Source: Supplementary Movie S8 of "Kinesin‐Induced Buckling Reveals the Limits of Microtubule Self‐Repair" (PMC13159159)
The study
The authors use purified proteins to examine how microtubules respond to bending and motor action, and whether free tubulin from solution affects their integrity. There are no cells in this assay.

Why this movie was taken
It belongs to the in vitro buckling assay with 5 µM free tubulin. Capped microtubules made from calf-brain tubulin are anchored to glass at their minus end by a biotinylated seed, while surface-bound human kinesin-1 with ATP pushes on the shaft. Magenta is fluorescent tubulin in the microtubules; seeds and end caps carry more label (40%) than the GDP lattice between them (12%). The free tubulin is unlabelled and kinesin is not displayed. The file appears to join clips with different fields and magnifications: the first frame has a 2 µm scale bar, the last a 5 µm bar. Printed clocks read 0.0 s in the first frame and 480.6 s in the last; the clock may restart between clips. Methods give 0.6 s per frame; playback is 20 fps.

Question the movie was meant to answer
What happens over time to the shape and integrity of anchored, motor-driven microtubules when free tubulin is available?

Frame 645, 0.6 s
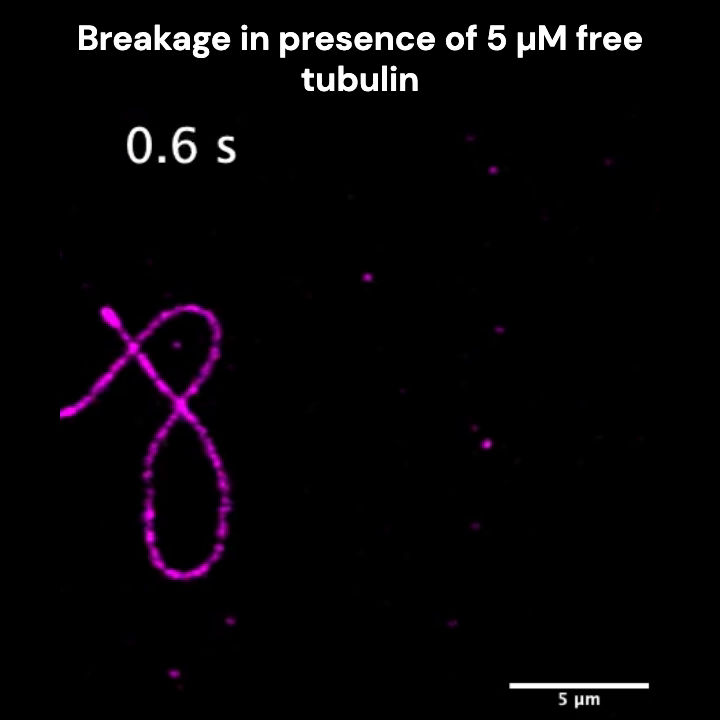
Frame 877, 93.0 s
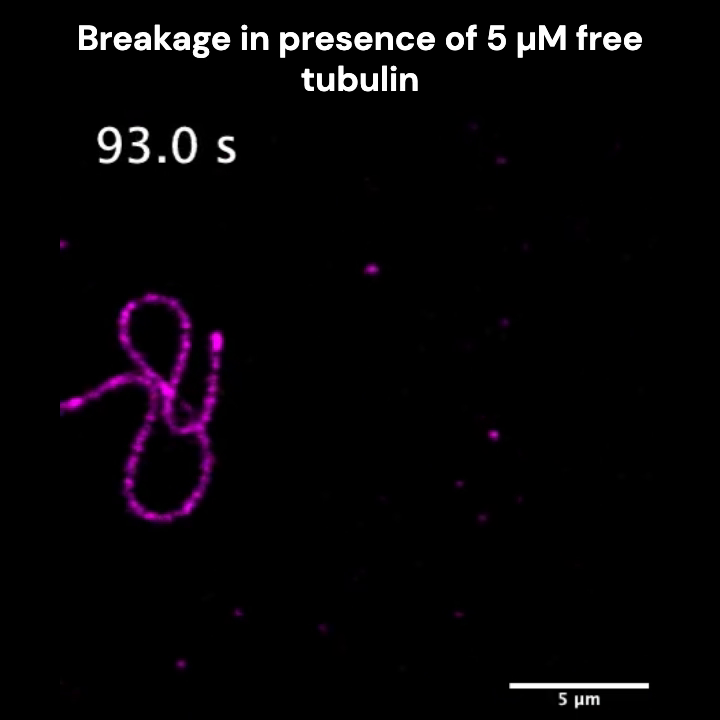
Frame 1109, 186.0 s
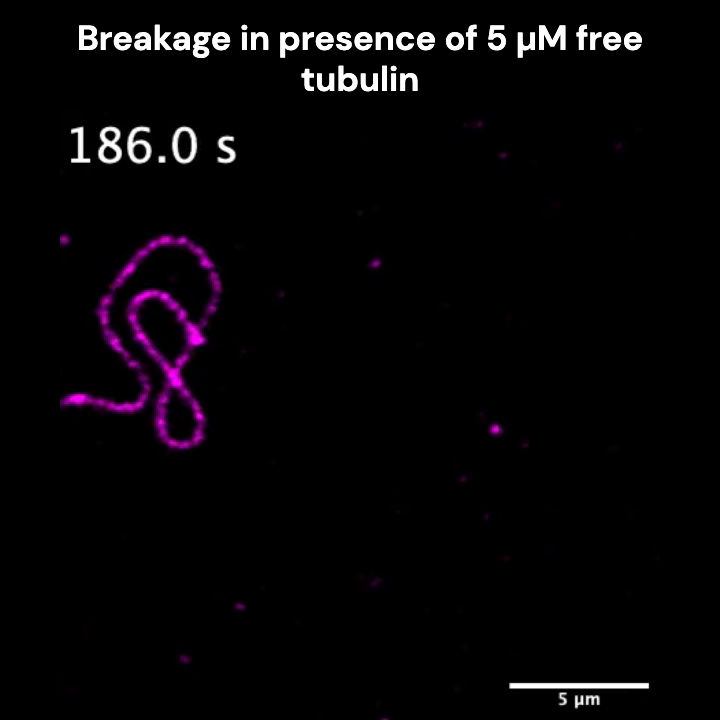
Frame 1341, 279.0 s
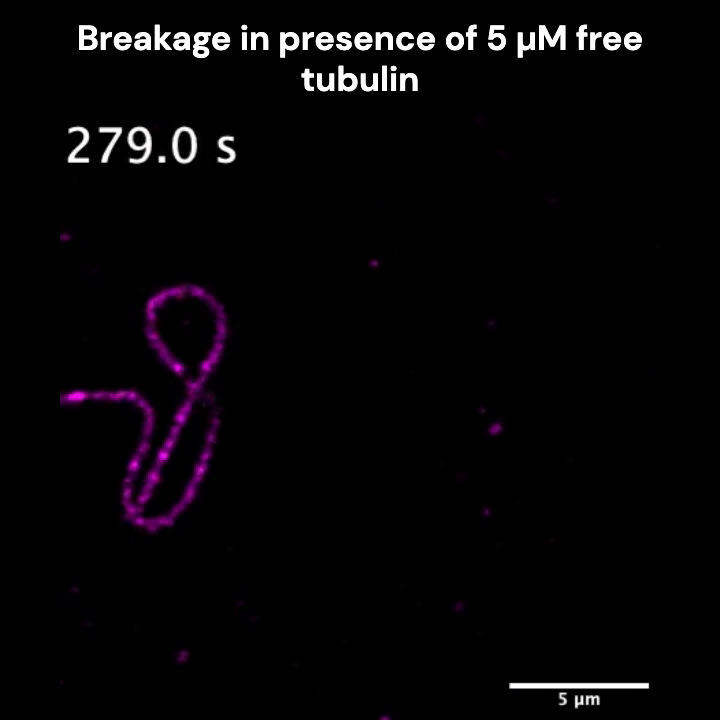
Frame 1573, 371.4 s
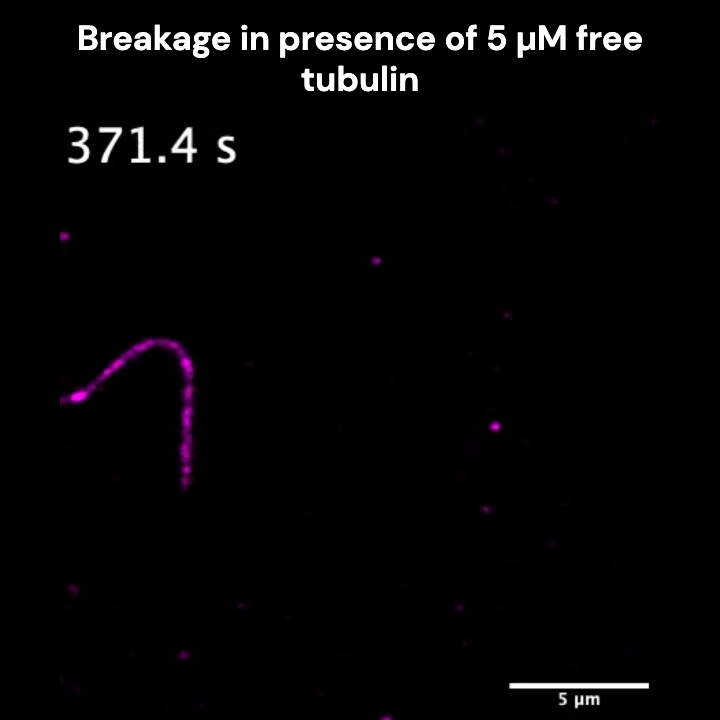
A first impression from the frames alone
The anchored microtubule may beat from side to side like a slow artificial flagellum. Seen: in the sampled frames the shaft leaves the seed toward one side at about 16, 79, 143, 207, 269, 354 and 416 s. In between it leaves toward the other side (about 37-59, 101, 164, 227-248, 290, 371-395 s). Established: a clamped elastic filament pushed along its length by motors can flap or spiral without any outside timing. Inference: the folding treated as irregular recycling may be a self-sustained oscillation of roughly 60 s. If so, each lattice site near the seed is bent alternately in opposite directions, which is cyclic loading and matters for any fatigue argument. The apparent beat seems to continue after the shaft is cut to about half its length, as expected if bending stiffness and motor speed set the period rather than total length. Caution: the sheets sample about every 21 s, so a period of three samples could be aliasing.

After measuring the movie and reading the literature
Anchored microtubule beats regularly at its base
One microtubule, glued down at one end and pushed by kinesin motors, swung from side to side near its anchor about once a minute for five cycles, with bends travelling outward; the paper already describes this kind of flagella-like motion in other microtubules.

First, what could not be tested: ATP and motor density were not varied in anything I examined, the post-break record is too short to fix a period, and the filament beyond 8 um was not traced. The cause of the beat, its independence of length and any link to fatigue are therefore open.

What is seen comes from one filament and about five cycles. A microtubule held by its seed is driven by kinesin into loops, and the shaft next to the seed swings from side to side. I traced the first 8 um in every available frame, 1.6 s apart, and checked 75 of 305 overlays by eye. Over the first 312 s the tangent angle 2.3 um along has a spectral peak at 60 s, and its autocorrelation returns at 59, 120 and 184 s near 0.5. Sub-windows give 55-63 s. The reader's fear of aliasing is removed.

Bends of alternating sign move outward from near the anchor at 0.16-0.42 um/s. This fits a clamped filament that buckles, carries the bend away, and buckles to the other side; that mechanism is inferred.

Several measurements count against a clean oscillator. Cycles are uneven, there is an extra switch at about 200 s, and random side-switching matches the spectral peak in about 4% of simulations. After the break only about one and a half cycles remain, with uneven half-cycles and inconsistent bend lags, before swinging stops. Of the two filaments traced in this movie only this one has a peak, although tracing of the other was poor. In the authors' flagella-like example the tracer finds outward bends, but the strongest period is 44 s at 1 um and 21 s farther out. Sites 2-7 um along reverse their bend 7-15 times before the break, which a single break cannot connect to fatigue.

The phenomenon is in the source paper. It names flagella-like oscillations with high curvature arising near the anchor, illustrates them in Figure 2d and Movies S2-S3, simulates them in Figure 5b and plots their frequency in Figure 7e. Figures 1, 3 and 6 and the supplementary figure images were not opened. The nearest independent paper I opened, KnotResolver, shows clamped, self-crossing microtubules on dynein with periodic base-to-tip waves; simulated pinned filaments also reverse from the pinned end.

What is left is small: in one of two looping filaments, a regular base may coexist with loops. This refines known behaviour.

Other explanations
1) Aliasing from sparse stills: excluded by 1.6 s sampling. 2) Random alternation between two buckling sides with no preferred period: disfavoured, not ruled out, P=0.02-0.04; about 25%. 3) Tracer or crossing artefact: under 5%; overlays follow the shaft in the inspected frames and raw frames show the alternation. 4) Stage drift or flow: under 3%; a background spot drifts slowly without a 60 s swing at the coarse times sampled. 5) Recycling or folding of the distal part drives the base: the outward order of bends argues against it, but the filament beyond 8 um was not traced. 6) Cyclic bending causes the break by fatigue: untestable from one break. Curvature changed sign 7-15 times in 334 s at 2-7 um; a 60 s beat would give about 11, so at 2-3 um (7 reversals) not every cycle reverses the bend past the 0.2 per um threshold. High curvature plus motor action, as the authors argue, explains the break equally well.

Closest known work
PMC13159159 (source, opened): same assay and same mode, with travelling curvature and a plotted frequency; this particular filament's rhythm is not analysed in what I read. PMC11483626 KnotResolver (opened, passages): nearest independent result; plus-end-clamped taxol microtubules on dynein that self-intersect, with tangent-angle kymographs showing periodic base-to-tip waves at a few millihertz; cites Yadav et al. 2024 (not opened). Motor, clamped end and period differ. PMC12056559 (opened, passages): simulated pinned actin filaments, with reversals starting at the pinned end. PMC8728166 and PMC6053307: search listings only, not opened. Left as new: only the measurement of a ~60 s base rhythm in 1 kinesin-driven looping filament.

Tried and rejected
Hysteresis crossings on lightly smoothed angles gave 10-64 s intervals because brief flips are counted; spectrum and autocorrelation were used instead, and both results are reported. First-clip tracing is unreliable because of loose fragments and a long bright seed. Persistence of the period after cutting: rejected as shown, only about 1.5 cycles. Fatigue as cause of breakage: untestable here. My earlier statement that this period is three times that of the authors' example is withdrawn: in S2 the strongest period is 44 s at 1 um and 21 s at 2-3 um, so the ratio depends on position. Filament length and the 'half its length' wording were not measured.

